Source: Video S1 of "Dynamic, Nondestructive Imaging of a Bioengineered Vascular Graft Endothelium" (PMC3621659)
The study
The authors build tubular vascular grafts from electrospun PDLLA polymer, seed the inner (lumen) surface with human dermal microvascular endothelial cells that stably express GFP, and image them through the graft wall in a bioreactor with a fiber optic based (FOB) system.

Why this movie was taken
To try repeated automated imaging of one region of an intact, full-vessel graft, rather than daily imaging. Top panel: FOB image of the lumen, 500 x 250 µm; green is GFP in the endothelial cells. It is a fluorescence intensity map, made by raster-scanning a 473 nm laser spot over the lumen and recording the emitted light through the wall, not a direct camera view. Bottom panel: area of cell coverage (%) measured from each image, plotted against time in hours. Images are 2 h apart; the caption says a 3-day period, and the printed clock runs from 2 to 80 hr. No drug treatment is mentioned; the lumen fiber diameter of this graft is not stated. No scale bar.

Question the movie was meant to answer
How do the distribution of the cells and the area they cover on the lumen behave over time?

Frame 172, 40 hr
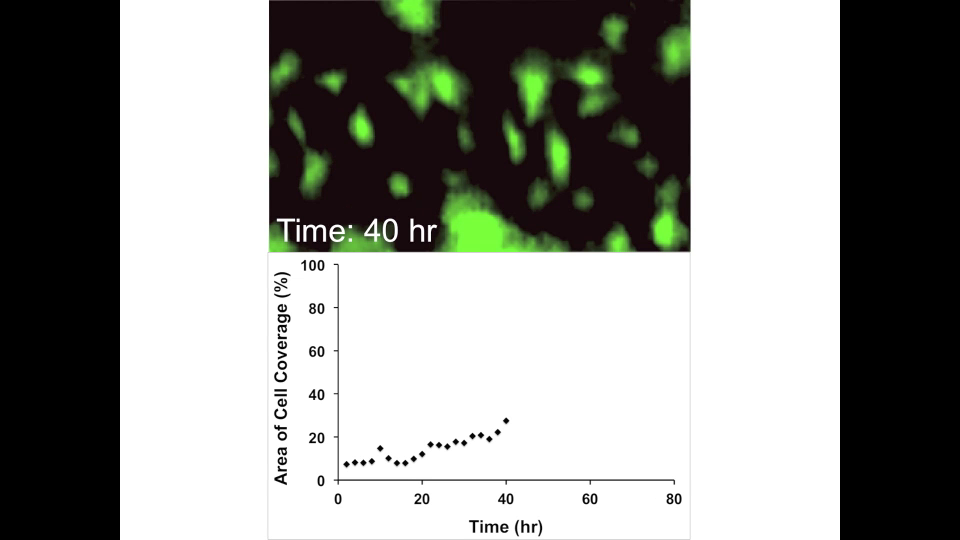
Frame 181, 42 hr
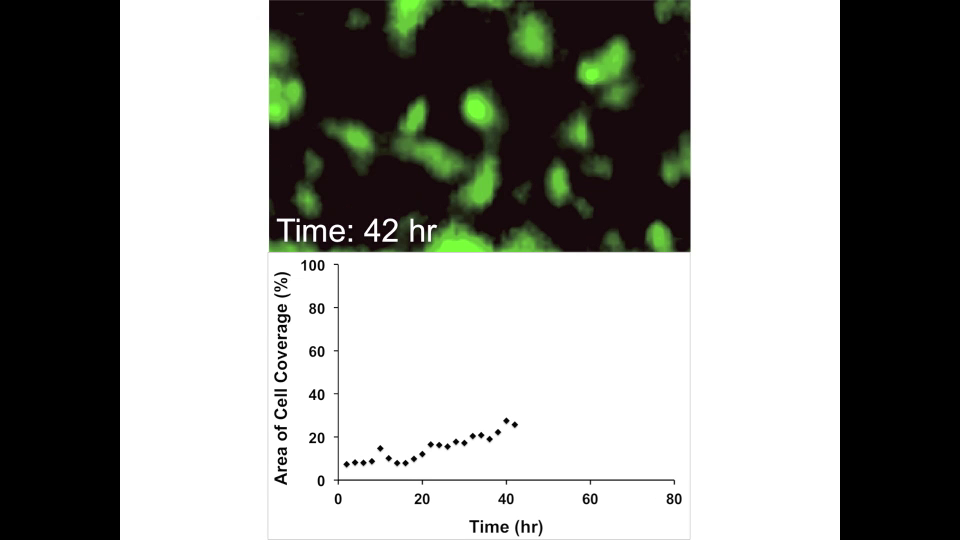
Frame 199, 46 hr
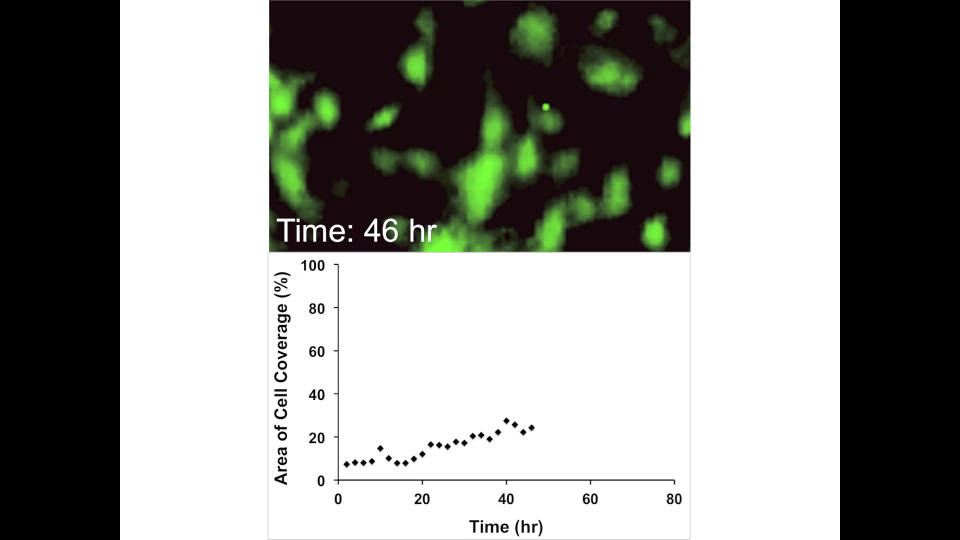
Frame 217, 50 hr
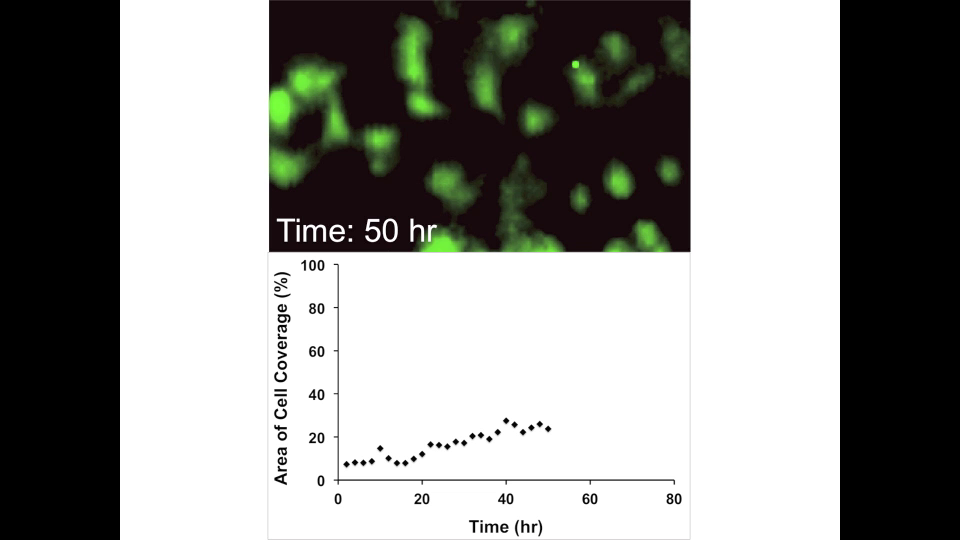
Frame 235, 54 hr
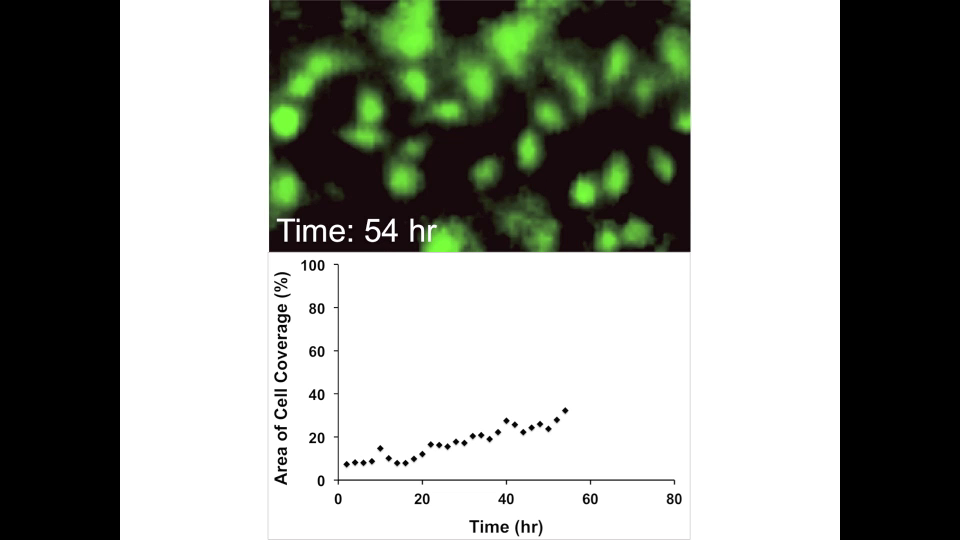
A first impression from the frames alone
A persistent hub keeps its place on the lower border while chains attach to it and break away. The notes treat this mass as one temporary pile-up after another. Across the whole movie a very bright mass recurs at nearly the same stretch of border in essentially every scan from about 40 to 80 hr, wandering only some tens of micrometres, while strands reach it at 44, 58, 66-70 hr and later separate. A fainter, mottled mass lies close by from 18 hr. Cells may pile up on a favourable or indented piece of scaffold, form a multilayered node, or divide there and supply neighbours. A fixed node in an otherwise unstable network would be a different kind of organisation from random contact turnover. Most of it may lie outside the field.

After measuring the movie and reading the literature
A lasting cell pile at the image edge
On the inside of one artificial blood vessel, a bright clump of endothelial cells at the image edge stays in nearly the same place for 16 scans in a row (42-72 hours), but at least two cell-sized spots stay put just as long or nearly so, and whether the clump acts as a hub for its neighbours was not shown.

Whether this clump is a hub cannot be tested here: there are no nuclei, no depth, no wider field, and the bright core is clipped. What can be tested is position, growth and contact, for one clump in one movie.

Position holds. From 42 to 72 h the same border patch is bright in 16 of 16 scans; at 74-80 h in 0 of 4, as the clump draws up and off the border. Its edges are almost unchanged in five scans at 46-54 h, and its centre wanders about 35 µm in all. Chance shifting of scans rarely gives such occupancy, although that test was made after seeing the site. Its bright area grows 4.1-fold while the upper field grows 1.9-fold, which speaks for something local.

Uniqueness does not hold. Two cell-sized spots on the right stay in place from 42-48 h and at moderate brightness are present in 18 and 17 of 20 scans, more than the clump's 16. Only at high brightness does the clump lead, 16 against 11.

The longer history does not hold either. The 40-to-42 h step is the worst match of 39 (r=0.24), and only 0.12 without the bottom strip; no shift or flip repairs it. The series may have been interrupted, or cells may have rearranged unusually. The mottled mass from 18 h and the big one at 40 h should not be joined to the later clump.

Contacts are weak evidence. Of three named times, one (44 h) shows a strand that joins and is free at 50 h, with flicker at a stricter level. At 58 h there is no bridge; at 66-70 h a bridge forms but is not released by 80 h. A 62 h contact depends on the level chosen. One of the single spots makes and loses contacts too.

The paper says only that cells migrate and coverage rises. All five figures were viewed; none shows this field, though Figs 2 and 4 show similar clusters. Thick endothelial nodes joined by remodelling branches are known on Matrigel, and on electrospun fibres cells gather fibres and fibronectin at nodes.

Best reading: an ordinary pile-up of slow cells, about 60%; a scaffold or optical site effect, about 20%; an organising hub, about 8%. What is left as new is one clump keeping its place over 16 scans on a graft lumen.

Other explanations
1) Organising hub that recruits or supplies cells: about 8%. For: 16 of 16 scans in place, 4.1-fold growth. Against: 1 of 3 named strand times shows contact and release, 58 h shows no bridge, spot A has similar contacts. Recruitment and supply untested.
2) Site fixed by the scaffold (pit, adhesion) or by a locally clearer wall: about 20%. For: near-constant edges in 5 of 5 scans at 46-54 h; bright bottom zone before 40 h. Against: faint or absent at 24-30 h; moves about 35 µm and off the border patch by 74-80 h. No topography or transmission map.
3) Different cells crossing the border in turn: about 7% for 42-72 h, against it the near-constant edges; but preferred for linking the 18-40 h masses with the later one, given the break at 40-42 h.
4) Debris, polymer signal or scan-edge artefact: about 5%. Size and outline change, and other bottom, top and right sites are much less occupied.

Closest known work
Nearest: PMC12074657 (opened, passages). Same: living endothelial cells climb on each other into thick nodes joined by thin branches that merge and remodel. Differs: Matrigel, 24 h, no single node followed on a graft. 
PMC6327038 (opened, passages). Same: endothelial networks with nodes on electrospun fibres; cells pull in fibres and lay down fibronectin at nodes where fibre density is high, the matrix change is permanent, which the authors say could stabilise it. Differs: soft dextran methacrylate fibres, 24 h, not a PDLLA graft lumen. It offers a ready mechanism for a fixed node, untested here. 
PMC3621659 (source, opened). Same cells and graft type, patchy clusters in daily images; no mass followed over time. 
PMC5882691 (opened, passages). Endothelial clusters joining into networks in chick embryos; not a fixed pile. 
Left as new: only that one clump on one PDLLA lumen kept its place over 16 two-hourly scans.

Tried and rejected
Stage drift as the cause of fixity: after 42 h the best whole-field shifts are a few px. A simple field shift or flip at 40-42 h: not found, with a working positive control; a missing interval or lost registration remains possible, undemonstrated. Uniform edge artefact: other bottom, top and right sites far less occupied; the left border reaches 60%. A strand at 58 h: no bridge. Hub as the only lasting site: rejected, A and B score 18 and 17 of 20 at level 150. Hub as the only site with strand contacts: rejected, A has them too. Withdrawn from my first version: that rising scan-to-scan correlation supports a slowing layer, because rising coverage alone could cause it. Not possible: cell or division counts, flow into or out of the clump.

